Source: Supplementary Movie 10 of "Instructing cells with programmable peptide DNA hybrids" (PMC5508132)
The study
The authors attach peptides to alginate-coated glass through complementary DNA strands, so that a peptide signal can be presented to cells or removed from the surface by adding soluble DNA. They test how cells respond to these changes.

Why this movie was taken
It follows one neurosphere, a cluster of neural stem cells from newborn mouse spinal cord, on a surface where the laminin-derived peptide IKVAV is switched repeatedly. The printed label gives the state: ON means IKVAV-DNA is on the surface; OFF means a displacing DNA strand has been added to remove it; a number in brackets appears to count the cycle. Single-panel, greyscale phase contrast with a 20x lens; no fluorescent marker. The caption gives one image every 6 min for 107 h 57 min; the file has about 432 distinct frames, so roughly 15 min apart. The printed clock, apparently hours:minutes, runs from 12:00 (IKVAV OFF) to 119:48 (IKVAV ON (2)); its zero point is not stated. Scale bar 30 µm.

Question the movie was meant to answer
Do the neurosphere and the cells around it change when the IKVAV signal is switched, and if so how, where and when?

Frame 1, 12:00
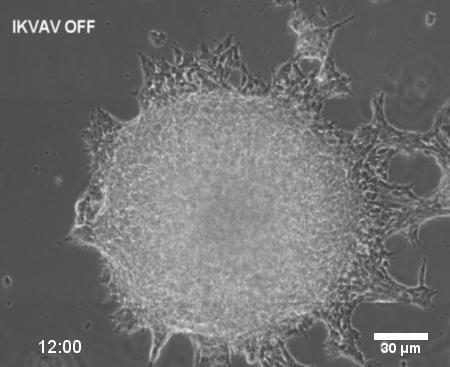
The neurosphere is a ball of spinal cord neural stem and progenitor cells, roughly 140 µm across, held together largely by cell-cell adhesion, and its outer cells are attached to the glass. Where a surface offers laminin-like cues, such cells typically engage them through integrins and other laminin receptors, couple them to actin and crawl outward; when grip weakens, actomyosin tension and cell-cell cohesion pull them back. Here the grip should depend mainly on IKVAV, because alginate alone resists cell attachment. The experiment asks whether removing and restoring that one peptide makes the outgrowth reversible.

Although the label already reads OFF, the neurosphere is still in a spread, adherent state. A fringe of flattened, tightly packed cells surrounds the thick core, which is too deep for phase contrast to resolve single cells. Pointed processes anchor the fringe, and smooth inward-curving edges between anchor points suggest a sheet under tension. Outgrowth is uneven: on one flank it forms broad multicellular strands enclosing cell-free gaps and reaching out of the field, perhaps toward a neighbouring cluster, while the opposite flank has only short tufts. This spreading probably arose during an earlier IKVAV ON period, with the displacing strand only recently added, so adhesions have not yet visibly failed. Cell-secreted matrix could also sustain them.

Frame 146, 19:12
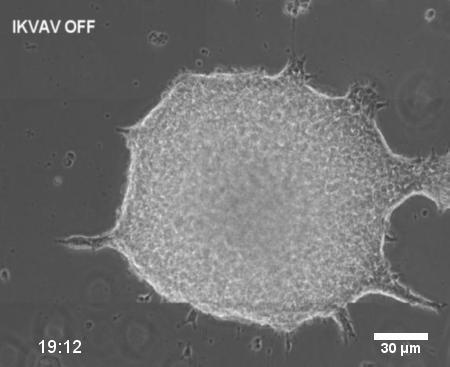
The neurosphere is losing its hold on the glass and drawing its outgrowth back in, as expected if removing IKVAV weakens adhesion so that actomyosin tension and cell-cell cohesion win. The fringe beside the poorly anchored flank had largely been pulled in by about 13:12, and the other fringes followed over several hours. By 19:12 smooth, taut arcs span only a few anchors.

Release is patchy. One process keeps its tip nearly fixed while the body retreats, stretching it to about 30 µm, and small remnants left behind on the glass are probably torn-off adhesive tips. Residual peptide or cell-secreted matrix may hold these points.

On the opposite flank, the strands close their gap and merge into one thick bridge. The body has shifted toward it, probably pulled by whatever lies beyond. The small cluster on another side is mostly drawn in, leaving a remnant on a thin tether. Spontaneous compaction remains possible; restoring IKVAV will test this.

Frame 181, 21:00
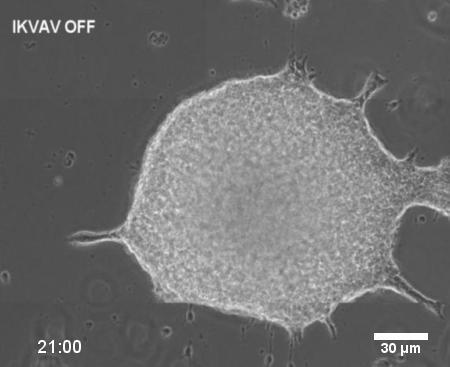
The neurosphere keeps losing its remaining anchors one at a time, and each freed stretch of rim rounds up. The corner at the top of the poorly anchored flank smooths out by about 19:48. The small spike next to it holds until 20:24, then is gone by 20:48, and the formerly angular edge there becomes a convex arc, drawn in roughly 10-15 µm overall. That quick snap suggests stored tension: while pinned, the rim is stretched between anchors, and once free, cortical contractility and cell-cell cohesion probably shape it like a surface under tension.

Other contacts weaken too. The tuft near the bridge narrows to a single flared stalk and leaves a fragment behind, while feet along the lower rim shrink to thin retraction fibres and remnants. The long process, whose tip had stayed nearly fixed, slides inward by about 5 µm, mostly at the end, so its grip is probably slipping. The bridge persists, keeping the cluster asymmetrical.

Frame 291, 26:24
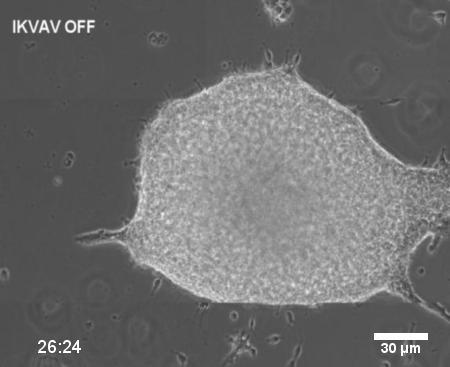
The neurosphere is still retracting where anchors fail, but it does not round up, because the remaining grips and the bridge hold it stretched. The lower rim loses most of its feet in the first hour, rounds out, then creeps inward more slowly, about 14 µm in all, leaving remnants on the glass. The flared stalk near the bridge holds until 23:12 and is gone by 23:48, leaving an elongated fragment; the rim there straightens within that short interval, again suggesting released tension. The lower edge's final flatness partly reflects an image-tile seam.

Toward the neighbouring side, the bridge thickens and narrows the gap beneath it, probably as cohesive cells move or are drawn into it. The long process slips only slightly.

The poorly anchored flank behaves differently: its upper part bulges out a few micrometres and its smooth rim gains fine spikes. With little retraction there, some may be new filopodia rather than retraction fibres, perhaps probing residual or cell-secreted ligand while IKVAV is still labelled OFF.

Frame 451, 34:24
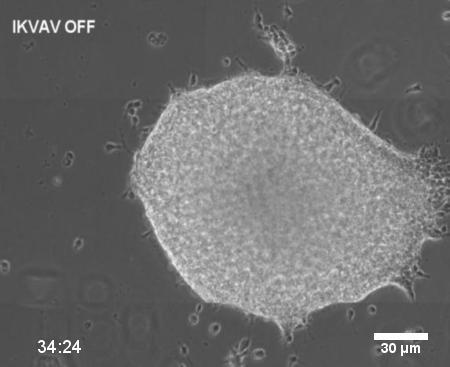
The neurosphere loses its strongest grips and becomes rounder, though it still probes the glass while IKVAV is OFF. The long process lets go between 30:24 and 30:36, leaving a small rounded body where its tip had been; the drawn-out corner at its base then pulls in about 20 µm to a smooth arc by 31:48. Abrupt release followed by recoil supports stored tension.

On the neighbouring side, the lower strand shortens to a stub, and the bridge's solid body gives way by 34:24 to a mesh of short processes near the field's edge. The bridge is probably peeling off, though its far end is out of view.

Other edges advance only for a time. The apex creeps about 7 µm toward the small cluster by 30:24, then recoils, leaving a thin tether; the cluster then elongates and moves inward, probably pulled along it. The poorly anchored flank also bulges about 7 µm by 30:24 and gives back more than half of that by 31:48. Apex, flank and process pull back within roughly an hour and a half of each other, so a shared rise in contraction or loss of grip is possible. The lower rim still grows a new pointed foot, suggesting fresh adhesion, perhaps to residual peptide or cell-secreted matrix.

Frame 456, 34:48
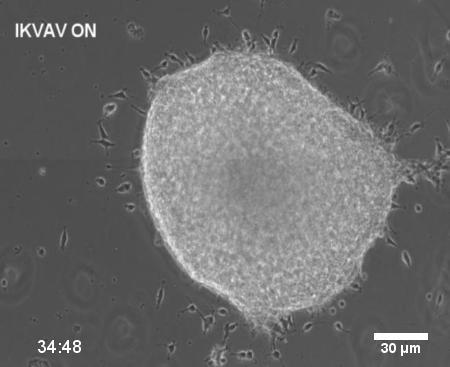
The neurosphere is caught at the switch back to IKVAV, and its large change probably sums the last of the OFF retraction with an unrecorded pause. Until 34:36 release continues modestly: the pointed foot beside the bridge shortens and its concave rim straightens. At 34:48, labelled ON, the whole field has jumped by roughly 10 µm, so handling for the DNA exchange probably interrupted imaging. The core's fine cellular texture has also changed about as much as it does over two hours or more of uninterrupted filming, so the 12 min probably underestimates elapsed time.

Allowing for that shift, the body is narrower along the bridge axis, by roughly 30 µm where the bridge root had been, the poorly anchored flank is a smoother arc, and the bridge is reduced to a thin multicellular strand. The tethered cluster is no longer recognisable.

Small bodies around the rim are now more numerous, and many are angular with fine processes. Some may be cells, not only torn-off tips as I suggested, already gripping restored ligand; exposure by retraction also fits. The neurosphere itself shows no clear re-spreading yet.

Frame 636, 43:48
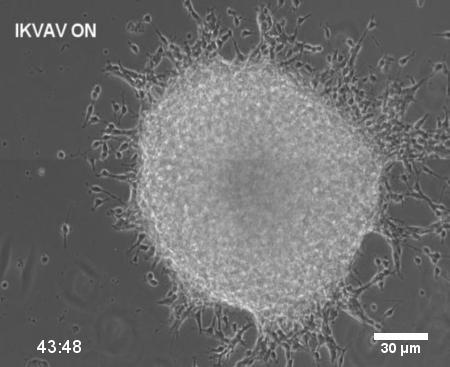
The neurosphere has re-established its grip and is sending cells back onto the glass, so its retraction under OFF was reversible. That argues against irreversible compaction or cell death and fits restored IKVAV supporting adhesion, though medium exchange could contribute. Outgrowth is slight at 36:12 and clear by 37:48, starting mainly where contacts persisted: the apex, the lower tip and the bridge side. The smooth, poorly anchored flank lags, its lower part sprouting chains of cells only by about 40:48.

By 43:48 processes and linked cells reach roughly 30 µm beyond most of the rim, while the core stays nearly the same size. Cells are probably crawling out of the sphere rather than the whole mass flattening. The bridge widens into a cellular mesh, and concave rim arcs between anchors suggest renewed tension.

Small bodies beside the rim change shape and join these strands, so many that I had called remnants are probably living cells left behind during retraction.

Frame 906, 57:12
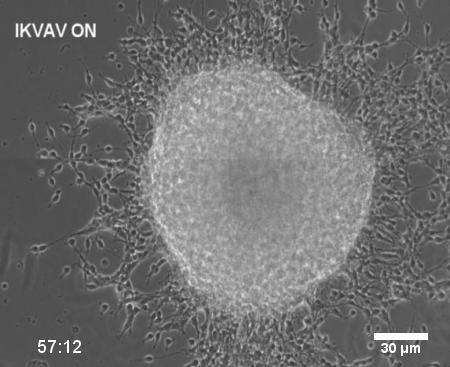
The neurosphere has moved from regaining grip to sustained dispersal, as its cells leave the ball and colonise the IKVAV surface. Emerging cells fill the gaps between earlier anchors, making the halo nearly continuous by about 48:12. The formerly lagging flank catches up, its front advancing from about 30 to 65 µm beyond the rim, roughly 3 µm per hour on average. Meanwhile the core narrows by several micrometres in each direction, supporting export of cells over flattening of the mass. Proliferation may add cells, and tension may compact the core.

On that flank, a crowded band at 46:00 thins into lobes and chains, which enclose cell-free spaces from about 50:24 and form a network by 57:12. Cells probably crawl along neighbours while cohesion and pulling tighten the arcs. Some slender cells at the front sit apart, so traction on the glass can apparently overcome cohesion. The bridge likewise merges into a broad mesh. Cell shape alone cannot show whether these cells are differentiating.

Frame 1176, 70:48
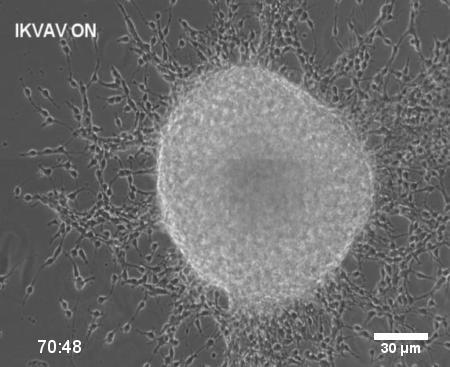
The emigrated cells now spread into sparser territory and continually rearrange, rather than advance as one front. On the formerly lagging flank, the outermost cells gain only about 7 µm, far slower than before, while chains and separate cells populate the open glass on either side. This suggests a balance between crawling outward and cohesion among neighbours, although some cells near the field's edge may come from elsewhere.

The network there is temporary. Its loops open and close through 61:48, its cells gather into a dense hub by 66:12, and the hub draws out into nearly parallel strands toward the rim by 68:24, then into a slanting band. Cells probably exchange contacts and pull on one another.

The core's rim on this flank smooths and recedes about 5 µm despite IKVAV being ON, consistent with continued cell export, tension, or both. At the lower rim, a rounded cell-free gap appears by 66:24, persists for about four hours with a smooth, taut edge, and opens into a notch beside the still-attached outgrowth by 70:48, suggesting local pulling.

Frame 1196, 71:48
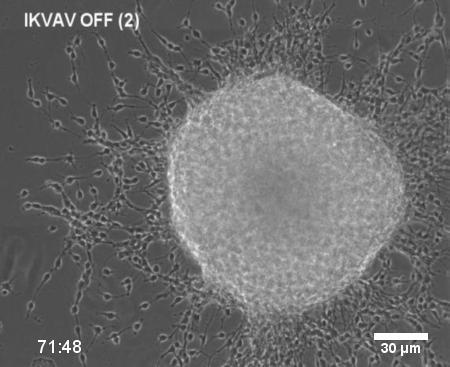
The emigrated cells keep exchanging contacts until the switch and show no clear retraction at the first OFF (2) image, though how long they had then been without IKVAV is unknown. Until 71:36 the core hardly moves. Beside its bridge-side lower rim, a strand parts by 71:12, merging two cell-free pockets, and a short chain of cells has crossed the opening by 71:36.

Between 71:36 and 71:48 the field jumps roughly 5-8 µm, many cells on the opposite flank regroup, including a new long chain, and the core's cellular texture changes about as much as in two to three hours of filming. As at the previous switch, an unrecorded pause for DNA exchange is likely. Across that break, the core lengthens about 10 µm along the bridge axis, mainly toward the bridge, and shortens slightly across it, so its projected area hardly changes; re-joined image tiles may account for a few micrometres. The stretch runs smoothly through the mass, so it changes shape rather than spreads. Leaning or pulling toward the bridge during fluid exchange, or uneven relaxation of tension, fits better than sagging, which should broaden it all round. The halo remains extended, with elongated, linked cells still attached.

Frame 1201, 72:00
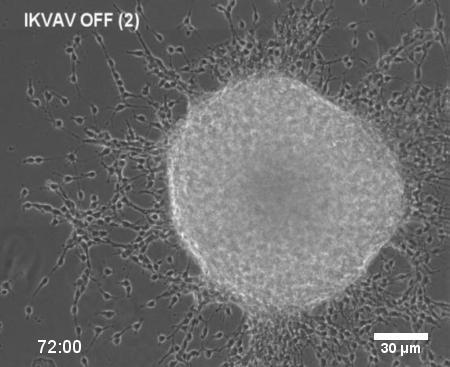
The outgrowth shows what may be local signs of lost grip within 12 min of the first OFF (2) image, while the halo as a whole remains attached. At the shoulder between the apex and the formerly lagging flank, a cell-free pocket already present at 71:48 clears further, and its edge tightens into a smooth concave arc between a strand and the core. Just below, tangled cells draw into nearly straight, parallel strands ending on the rim. Both suggest that actomyosin tension is taking up slack as some adhesions yield.

Single cells hint at the same: a linked, elongated pair near the shoulder becomes rounder almost in place, and some contacts between outlying cells thin or part. Loss of IKVAV could cause this, but similar pockets and strands formed and closed within minutes to hours under ON, and recovery from medium exchange is possible.

The core keeps its altered outline, so that step at the switch was not a momentary wobble, and the mass itself is not yet retracting.

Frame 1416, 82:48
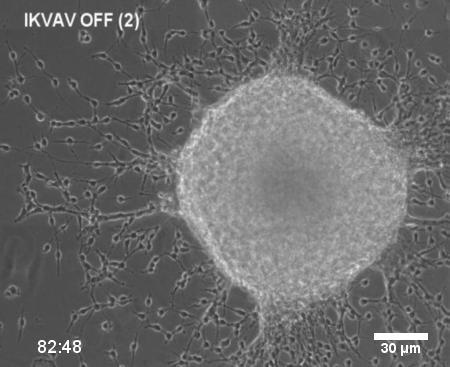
The neurosphere is losing grip along its rim while many emigrated cells stay on the glass, so its second OFF response is more a partial separation of core and halo than wholesale withdrawal. Crowded cells beside the bridge-side rim thin out and open cell-free pockets. The core draws in about 5-10 µm on the formerly lagging flank, most clearly toward the lower tip, but hardly moves on the bridge side. It becomes angular because surviving attachments hold its corners.

Tension becomes concentrated in those attachments: a smooth, taut edge forms at the lower tip by 73:48 and persists, and a straight strand spans the bridge side by 75:36. On the formerly lagging flank, the network gathers into bundles by 77:24-79:12. By 82:48 one ends in a small rounded clump at the rim, perhaps where contact is failing.

Outlying cells remain elongated, and some sit farther out. Unlike the first OFF fringe, they may be held by secreted matrix or residual IKVAV, with cell-cell links yielding first.

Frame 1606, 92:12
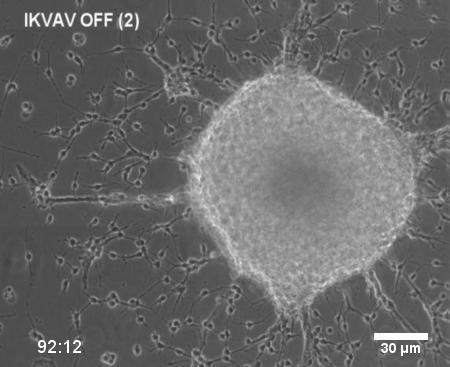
The neurosphere continues to separate from its halo, with its remaining attachments concentrating into fewer, tauter cords while most emigrated cells stay on the glass. At the lower tip, the taut edge holds until 87:36 and is lost by 89:12; the broad crowded foot then narrows to a cone on a thin tether. The apex tuft and bridge-side crowd similarly thin into strands, and straight bundles emerge on the lower bridge side by 87:36.

The core barely shrinks but moves about 5 µm toward the bridge side, probably through unequal pulling as contacts on the formerly lagging flank yield. The bundle there straightens by 86:00 and stays connected, though faintly at the rim, so its clump did not mark imminent failure, as I suggested.

Near the shoulder, cells gather into a dense knot by 90:36, detached from the core's edge, suggesting that cohesion now organises the halo locally. Most outlying cells remain elongated and linked, so OFF (2) has not abolished their grip; residual ligand or secreted matrix remains plausible.

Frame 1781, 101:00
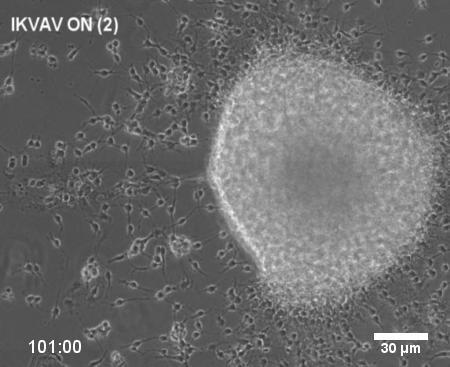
The neurosphere responds to restored IKVAV with a second burst of outgrowth, again first on the sides that kept contact. The label changes between 94:12 and 94:24, with a small field jump. Straight bundles on the lower bridge side last to the final OFF image; one is missing at the first ON image and the other frays within the hour, perhaps through fluid exchange, late OFF release or tension easing as rim cells regain grip. Cells then crowd the bridge-side rim by 96:36 and the apex and lower tip by 98:00. By 101:00 they form a dense, nearly continuous fringe, whose softened edge suggests the mass is thinning onto the glass there.

The formerly lagging flank stays steep and smooth and recedes about 10 µm from 96:36 onward, while the bridge-side rim advances about 6 µm and the apex about 5 µm. The core is probably being pulled toward its stronger grip. One thin tether still holds the flank at a sharp corner, although the bundle beyond it loosens into scattered cells.

The existing halo does not simply re-spread: many outlying cells become shorter and less linked, and some gather into small clumps; farthest out, tile overlap doubles some cells. Weaker cell-cell pulling is possible, as are effects of medium exchange or proliferation.

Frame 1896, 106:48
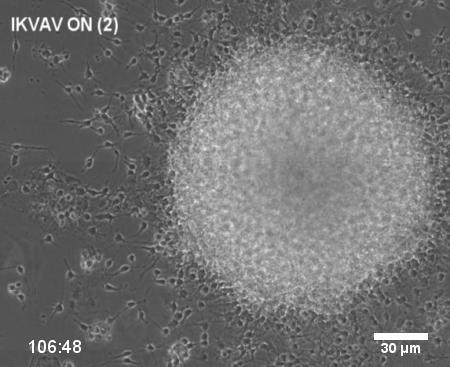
The neurosphere's lagging flank finally engages the glass, and the mass itself now spreads. The flank stops receding by about 101:24, and its upper part begins to advance and roughen by 101:36 while the tether is still attached; the tether is gone by 102:24. Grip therefore seems to return before the last pull outward is lost. The front gains about 9 µm by 102:48, becoming ragged from the upper part downward, and by 104:00 the lower concavity has filled too. It then slows from roughly 5 to 2-3 µm per hour, gaining about 20 µm overall at mid-flank and more below.

The bridge-side rim barely moves, so the body broadens by nearly 20 µm rather than shifting. This differs from the first ON, when cells left a narrowing core. Once rim cells grip, substrate adhesion probably overcomes surface tension and the aggregate flattens, like a droplet wetting glass; loss of the bright, steep rim supports a thinner edge. Relaxing tension within the mass or sagging could add to the initial burst.

The fringe reaches a small clump near the lower flank by 104:00 and merges with it, so cohesion also re-absorbs emigrants. Some outlying cells regain long processes.

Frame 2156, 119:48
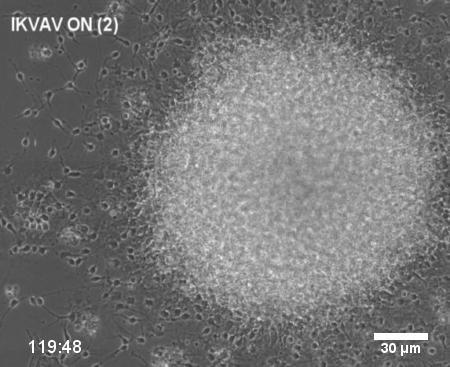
The neurosphere keeps flattening onto the IKVAV surface, slowly and mainly on the formerly lagging flank. That front creeps out another 10-15 µm, about 1 µm per hour, while the bridge-side rim hardly moves, and its edge grades into a fringe of small cells. Such slow, sustained spreading argues against sagging alone and fits adhesion gradually overcoming cohesion as cells in a viscous mass rearrange. Fading of the dark centre suggests thinning, though height is not measured and proliferation could contribute.

The advance is uneven: a lobe near the apex leaves the shoulder concave by 117:36. The expanding fringe overtakes nearby emigrants, but the clump outside the lower flank stays intact and moves roughly 20 µm, partly outward, so re-absorption is not general. Farther out, many cells are compact and others linked by long processes.

Across both cycles, the core's grip was at least partly reversible, whereas emigrated cells became less dependent on the switch, perhaps through secreted matrix.

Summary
The neurosphere behaves like a cohesive, contractile mass whose spreading depends on the balance between grip on the glass and cell-cell cohesion plus actomyosin tension. It starts spread at 12:00, already labelled OFF. It then sheds anchors one by one, draws in its fringe and becomes a smooth-edged body by 34:24, though part of the bridge remains and some edges briefly re-advance before recoiling around 30:24-31:48. After IKVAV returns (ON labelled at 34:48), outgrowth is slight at 36:12 and clear by 37:48. Cells then leave a narrowing core and build a broad, rearranging halo by 70:48. At OFF (2), from 71:48, the halo mostly stays attached while the core's rim loses contacts; one flank recedes about 13 µm by 94:12 as the body shifts toward the bridge, but its projected area falls only about 6%. Connections collect into taut cords by 82:48-92:12. After ON (2), labelled from 94:24, a dense fringe forms by 101:00. The lagging flank turns outward from about 101:36, and the mass broadens and probably flattens through 119:48, its projected area with fringe growing by roughly 60%. IKVAV is reported to bind β1-integrin (PMC5829305), so an integrin link is likely, but no molecule is imaged.

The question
Yes, the neurosphere and its surroundings change after each switch, but the movie answers the question only partly. The first cycle is clearest: the whole outgrowth retracts over about 22 h (12:00 to 34:24), then re-forms within 2-3 h of the first ON image and expands for more than a day (37:48 to 70:48). The second OFF acts mainly at the core-halo boundary (72:00 to 92:12), and the second ON brings renewed outgrowth and spreading of the mass (96:36 to 119:48). Timing supports IKVAV control, and in the paper's two OFF-only movies (Supplementary Movies 8 and 9, 34 h each) neurospheres retract without re-spreading, which argues against spontaneous recovery. However, this is one neurosphere without a scrambled-peptide or exchange-only control, each switch coincides with a field jump and probably an unrecorded pause of an hour or more, and peptide on the surface is not measured. The abrupt change in core shape at 71:48 therefore says little about IKVAV.

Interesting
First, emigrated cells largely keep their attachment through OFF (2), whereas the first OFF fringe was mostly drawn in. The contrast is partial: small bodies left behind in the first OFF later move and join strands, and in Supplementary Movie 8 separate cells and cords stay on the glass throughout 34 h OFF. Neurospheres contain their own fibronectin and laminin (PMC1769506), so emigrants may lay down matrix; incomplete displacement is also possible. The persistence is clear; its cause is uncertain. Staining for laminin and fibronectin, blocking secretion and using fluorescent IKVAV-DNA would separate these.

Second, the two ON periods differ: cells leave a narrowing core in the first, whereas the body itself broadens in the second. Another neurosphere (Supplementary Movie 12) also broadens with a dense fringe at its second ON, although FGF-2 was removed there too. Secreted matrix, weaker cohesion or proliferation could shift the aggregate toward wetting-like spreading. I am fairly sure of the difference, but thinning is only inferred. Three-dimensional imaging, cadherin or myosin inhibition and a division label would test it.

Third, at 119:48 the outlying cells are often compact, with several granular clumps among them. These could be re-aggregating progenitors, dividing clusters or dying cells; I am unsure which. Tracking individual cells, with Sox2, neuronal and glial markers, EdU and a death dye, would distinguish them.

